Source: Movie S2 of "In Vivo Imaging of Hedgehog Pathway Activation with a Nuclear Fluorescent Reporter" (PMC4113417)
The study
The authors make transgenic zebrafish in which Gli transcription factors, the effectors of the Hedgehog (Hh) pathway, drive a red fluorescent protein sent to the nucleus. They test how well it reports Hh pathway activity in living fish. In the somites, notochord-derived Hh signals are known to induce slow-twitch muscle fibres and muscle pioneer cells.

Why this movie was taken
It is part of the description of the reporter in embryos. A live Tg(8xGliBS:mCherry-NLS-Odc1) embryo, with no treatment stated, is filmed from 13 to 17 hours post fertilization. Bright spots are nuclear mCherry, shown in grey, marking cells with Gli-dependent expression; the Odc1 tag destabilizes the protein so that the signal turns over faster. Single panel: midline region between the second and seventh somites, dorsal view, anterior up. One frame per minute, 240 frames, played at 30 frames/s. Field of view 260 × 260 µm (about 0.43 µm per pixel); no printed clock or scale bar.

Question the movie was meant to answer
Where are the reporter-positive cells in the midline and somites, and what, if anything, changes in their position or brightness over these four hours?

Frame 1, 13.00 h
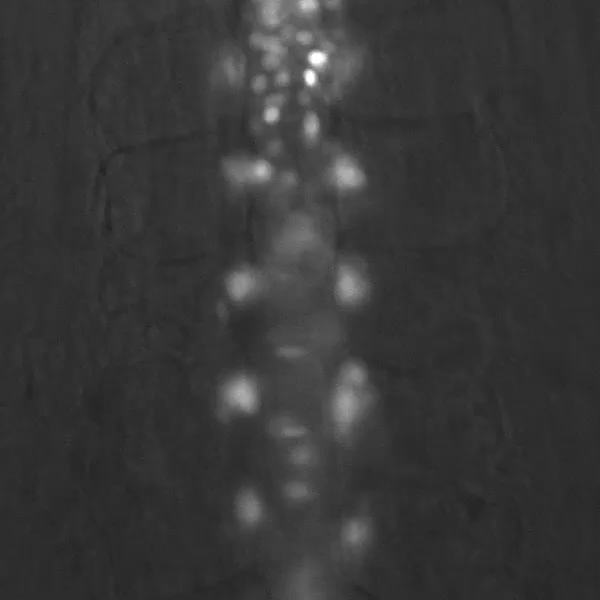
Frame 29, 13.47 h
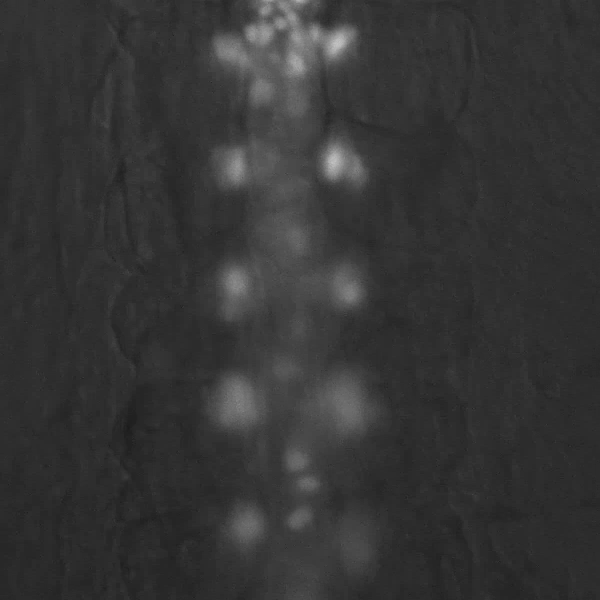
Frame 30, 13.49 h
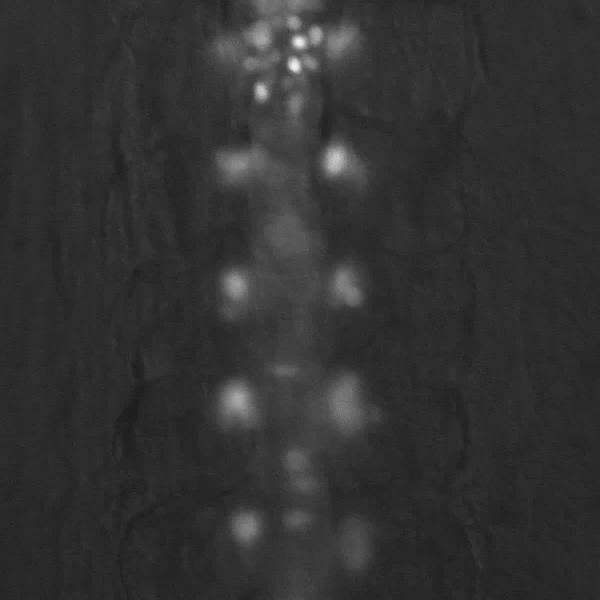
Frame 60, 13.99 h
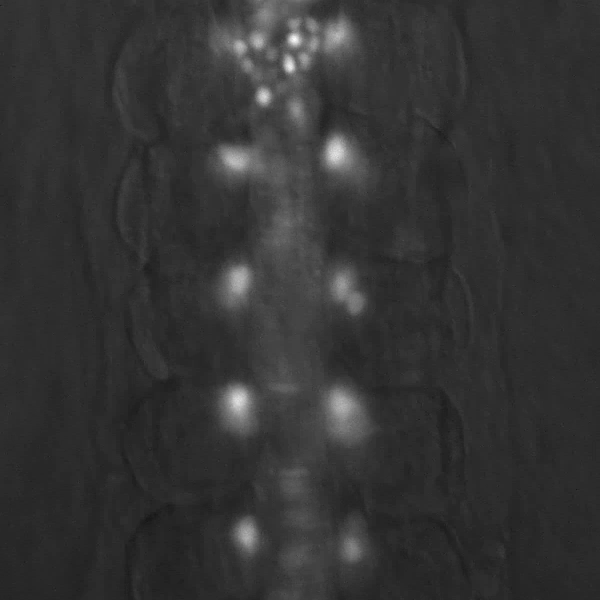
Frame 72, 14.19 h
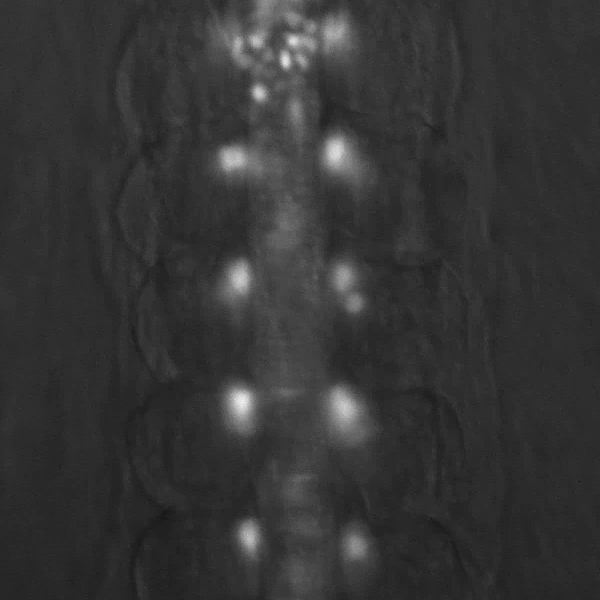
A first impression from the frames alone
An initial left-right axial misalignment of the youngest pair of positive groups shrinks to about zero in two hours. At 13.00 h the left group lies about 10 µm headward of its right partner, while the three pairs ahead are level to within about 2-3 µm, so tilt of the whole trunk does not explain it. The offset falls gradually to roughly 8 µm (13.49 h), 5 µm (13.67-13.99 h), 3 µm (14.19 h) and about 0 by 14.94 h. The left group moves about 19 µm tailward and the right about 8 µm. The left interval to the next group ahead grows from about 50 to 58 µm, while the right stays near 57 µm. The notes averaged left and right and missed this. Inference: the shorter left segment may be catching up in length, a correction of bilateral asymmetry. Other zebrafish work reports that left and right somites start unequal and adjust mechanically after forming. Alternatively, different nuclei dominate each cluster as focus changes, especially on the blurred right side around 13.3-13.5 h.

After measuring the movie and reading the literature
One staggered left-right muscle-precursor pair becomes level
In a young zebrafish, the left and right Hedgehog-responding muscle-precursor clusters of one body segment start about 10 µm out of register and become nearly level within two hours; whether the cells shift inside the segment, the segment itself evens out, or different cells come into view cannot be settled from this film.

The observation is real. The last complete pair of Hedgehog-responsive groups starts 10.6 µm out of register, left side headward, and falls to 8.4 µm by frame 30, 5-6 by frames 54-60, 1.9 by frame 90 and about 1 by frame 117, then stays at 1-3 µm. It is one pair of four: the others begin nearly level and show no levelling. Trunk tilt is too small to explain it, and refocusing barely moves it. The soft spot is the right group, which blurs at frames 10-35 and returns elongated, so the nuclei before and after may differ.

What levels the pair cannot be settled. Several measurements count against my preferred reading, nuclei shifting within the somite. The groups do not become more compact in this movie. Apparent border positions depend on focal plane: the border offset jumps from 6.9 to -0.9 µm at one refocus, and comparing just-refocused stretches before and after makes the border level along with the groups. The border behind the pair also looks 3-7 µm further tailward on the right in the first frames, so a true somite offset may be present. In frames 75-110, borders and groups advance alike and do not discriminate.

In favour, the stretch with the best evidence is frames 32-56. There the border ahead moves 2.6 µm on the left and 5.2 on the right, while the groups move 3.5 and 0.5, so the groups level as the border becomes less level. Growth of the left interval is not special either, because the interval ahead grew by about 9 µm on both sides. Full somite lengths on both sides are never visible together later, so the catching-up idea is neither shown nor excluded.

Movie S1, a second embryo, begins earlier. Nuclei form uneven columns and separate tracks merge into one band per somite. In two of two pairs the offset shrinks, -5.8 to -1.4 and -3.4 to -1.7 µm, with the right side leading, which argues against a fixed bias. Over that time only one of the four clusters clearly narrows, and borders there are too noisy to use.

The source paper does not discuss left-right register. The nearest work opened describes adaxial cells flattening, interleaving and elongating within new somites; linking that to the levelling is inference. What is left as new is a modest stagger in two embryos, cause untested. Membrane-labelled 3D films of several embryos would decide.

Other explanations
1. A shorter left somite evening out (first reader): about 25%. For: border behind the pair is about 3-7 µm further tailward on the right near the midline in frames 2-8, the same sense as the groups; comparison (d) above; left interval grows by 9 µm. Against: frames 32-56; the interval ahead also grew by about 9 µm on BOTH sides, so growth alone is not correction. Untestable here: the border behind leaves the field after about frame 12, so left and right somite lengths are never both measurable later.
2. Changed focus or a different right nucleus dominating: about 30%. For: fading, elongated return and peak step on the right. Against: both sides are sharp at frames 1-4 with the offset at 10 µm, and compact at frames 48-90 while it falls from 6 to 2 µm.
3. Whole-trunk tilt or drift: excluded as main cause.
4. A fixed left-right bias: not supported; the leading side differs between the 2 embryos.

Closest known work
Nearest opened: PMC3486873 (Nguyen-Chi 2012; sections read): soon after somite formation adaxial cells flatten, interleave and elongate to span the somite, anterior mid-level cells first. Same: reshaping of these cells within a somite. Left as new: only the left-right stagger of the groups and its loss, which the passages read do not mention.
PMC6632013 (opened): review of adaxial fates; no left-right register in passages read.
PMC8863375 (opened): mentions retinoic acid and somite symmetry as background, and notochord-somite mechanics in adaxial remodelling; not register of clusters.
PMC5620087, PMC3010978 (abstracts only): symmetric somite formation lost on perturbation.
Work on somite surface tension evening left and right lengths is known to me from memory only; four searches did not return it, so it is a lead, not a test.

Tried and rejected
Compaction as the cause in the main movie: spread does not fall. The claim that the right group nears its border in frames 74-117 was withdrawn after patch matching. Patch matches over long gaps (32 to 70, and left 56 to 70) gave poor correlations (0.26-0.45) and implausible shifts, so they are not used. Minimal-path tracing was noisy and clipped at the frame edge; mirrored correlation recovered injected shifts within 0.5 µm but had low real correlations and several peaks. Border offsets in Movie S1 scatter from -9 to +4 µm, mostly within 4 µm, too noisy to say whether borders level there.

